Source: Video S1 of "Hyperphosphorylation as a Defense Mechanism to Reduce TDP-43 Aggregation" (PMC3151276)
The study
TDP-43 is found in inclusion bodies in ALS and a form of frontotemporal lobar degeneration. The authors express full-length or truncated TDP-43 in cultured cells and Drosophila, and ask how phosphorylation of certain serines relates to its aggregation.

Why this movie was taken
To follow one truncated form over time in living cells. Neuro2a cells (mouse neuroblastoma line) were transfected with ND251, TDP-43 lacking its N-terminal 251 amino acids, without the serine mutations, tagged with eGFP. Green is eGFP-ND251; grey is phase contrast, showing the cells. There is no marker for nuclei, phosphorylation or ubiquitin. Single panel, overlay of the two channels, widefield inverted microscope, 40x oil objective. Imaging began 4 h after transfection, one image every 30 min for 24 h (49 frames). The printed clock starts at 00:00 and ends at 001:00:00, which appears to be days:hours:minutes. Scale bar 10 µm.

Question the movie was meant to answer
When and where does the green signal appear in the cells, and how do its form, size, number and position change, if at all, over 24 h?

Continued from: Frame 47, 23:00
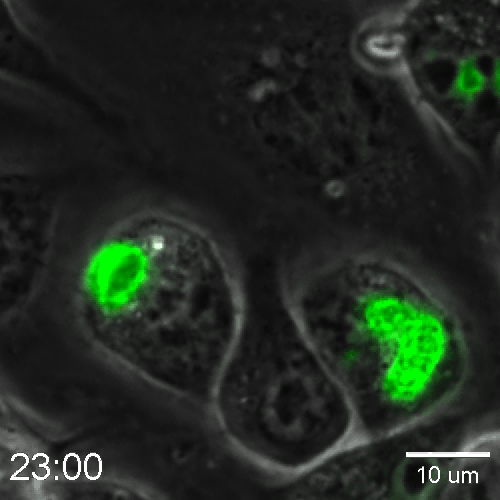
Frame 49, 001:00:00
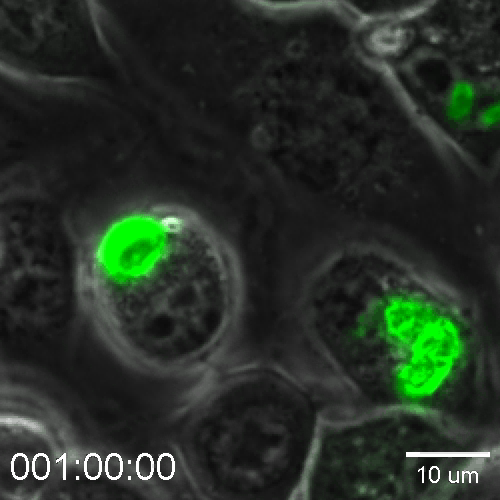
By 28 h after transfection, the three cells whose inclusions are still in view keep their eGFP-ND251 inclusions, with no sign of clearance. The left cell stays tapered at 23:30, then rounds into a haloed oval by 24:00, probably by losing adhesion and contracting its cortex. Its inclusion reaches about 9 by 7 µm, with roughly 70% more area than at 19:00, while the right cell's hook gained less than 10%. Rounding may lift it toward or out of focus, but the growth began well before. Its small, off-centre interior had widened at 23:30, so rotation and focus explain this better than steady inward filling. Large dark bodies, probably nucleoli, lie on the opposite side, favouring a cytoplasmic inclusion beside the nucleus.

The right cell's hook shows clearer packed rings, still unfused. Its tiny focus becomes a faint haze near the upper arm, perhaps merging or defocused. The upper neighbour's patches become two compact ovals beside a large nucleolus, repeating the first pair's diffuse-to-compact sequence about 13 h later but probably inside the nucleus. The lower-right cell shows only faint, granular signal in its cytoplasm; the nuclear region that held its patches is outside the field, so their fate is unknown.

The unlabelled neighbour retreats from between the pair, so its intrusion was temporary.

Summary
Neuro2a cells express eGFP-ND251, a fragment dominated by TDP-43's aggregation-prone C-terminal region, and concentrate it into lasting inclusions. No reporter is detectable at 00:00 or 02:59. Two cells show a trace at 05:00 and clear diffuse signal at 05:29, about 9.5 h after transfection. Foci appear in both by 06:30 and multiply in the right cell by 07:00, while the surrounding haze fades. This sequence suggests nucleation above a threshold concentration, followed by recruitment of soluble fragment.

From 09:00 to 15:00, the left cell's inclusions reduce to one dominant body with a bright rim and dim centre, while the right cell packs several ring-like bodies into an arc beside the probable nucleus. The right assembly then plateaus; the left body pauses, then grows again from about 19:30 to the end. Both cells keep moving, rounding and spreading without visible clearance. A neighbour rounds at 10:00 and is replaced at 11:00 by two cells, probably its daughters. Both later express: one from 16:59, with patches by 18:00, and the other from 18:30, with patches by 20:00 and compact ovals by 001:00:00. Many neighbours remain dark, so much of the shape change seen here need not reflect aggregation.

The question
The movie answers this clearly for timing and form, but only partly for location. Signal starts diffuse (05:29-06:00), becomes several small foci (06:30-07:00), then fewer, larger or clustered inclusions (11:00, 15:00) that persist to 001:00:00. The left cell goes from several foci to one body, about 9 by 7 µm at the end; the right cell's foci gather into a mottled hook. In this pair the main inclusions sit beside the probable nucleus and travel with the cell, favouring cytoplasm. In the two late cells the signal fills spaces between nucleoli and condenses there, favouring the nucleus. No nuclear marker confirms either. Four cells form compact inclusions, but one carries them out of view by 21:00. Thirty-minute intervals and focus changes obscure individual fusions, and without a comparison construct the movie cannot test phosphorylation.

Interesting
1. The same fragment forms two architectures in the first pair: a rimmed body in the left cell (18:00) and packed, unfused rings in the right (11:00, 001:00:00). Slowly relaxing material, trapped organelles, or eGFP that is excluded or quenched in a crowded core could explain them. In neurons, a similar fragment forms gel-like, amorphous inclusions (PMC9171420). I am confident of the difference, not its cause. Confocal imaging, correlative electron microscopy and FRAP of rim and centre would test it.

2. Expression starts in pairs of cells. The first two begin as small, rounded, touching cells and light up together; the late two appear at 11:00 where one rounded cell had been and light up about 6 and 7.5 h later. In HeLa and U2OS cells, transfected plasmid is expressed only after mitosis, usually 2-5 h later (PMC8776997). Mitosis may thus set when each cell starts, after which foci follow within about 1-1.5 h. Confidence is moderate, since no furrow was caught and only one division is inferred. A nuclear marker and shorter intervals, or arresting cells before mitosis, would test it.

3. The late pair's inclusions are probably nuclear (17:30, 20:00, 22:00), and a tiny focus beside a nucleolus in the right cell (11:00, 15:00) may be too. In NSC-34 cells, about 5-11% of cells with aggregates of C-terminal fragments had them in the nucleus (PMC3013128). Confidence is moderate for the late pair and low for the tiny focus. Confocal stacks with nuclear-envelope and nucleolar markers would decide, and would show whether the site is fixed when the nuclear envelope reforms after division.

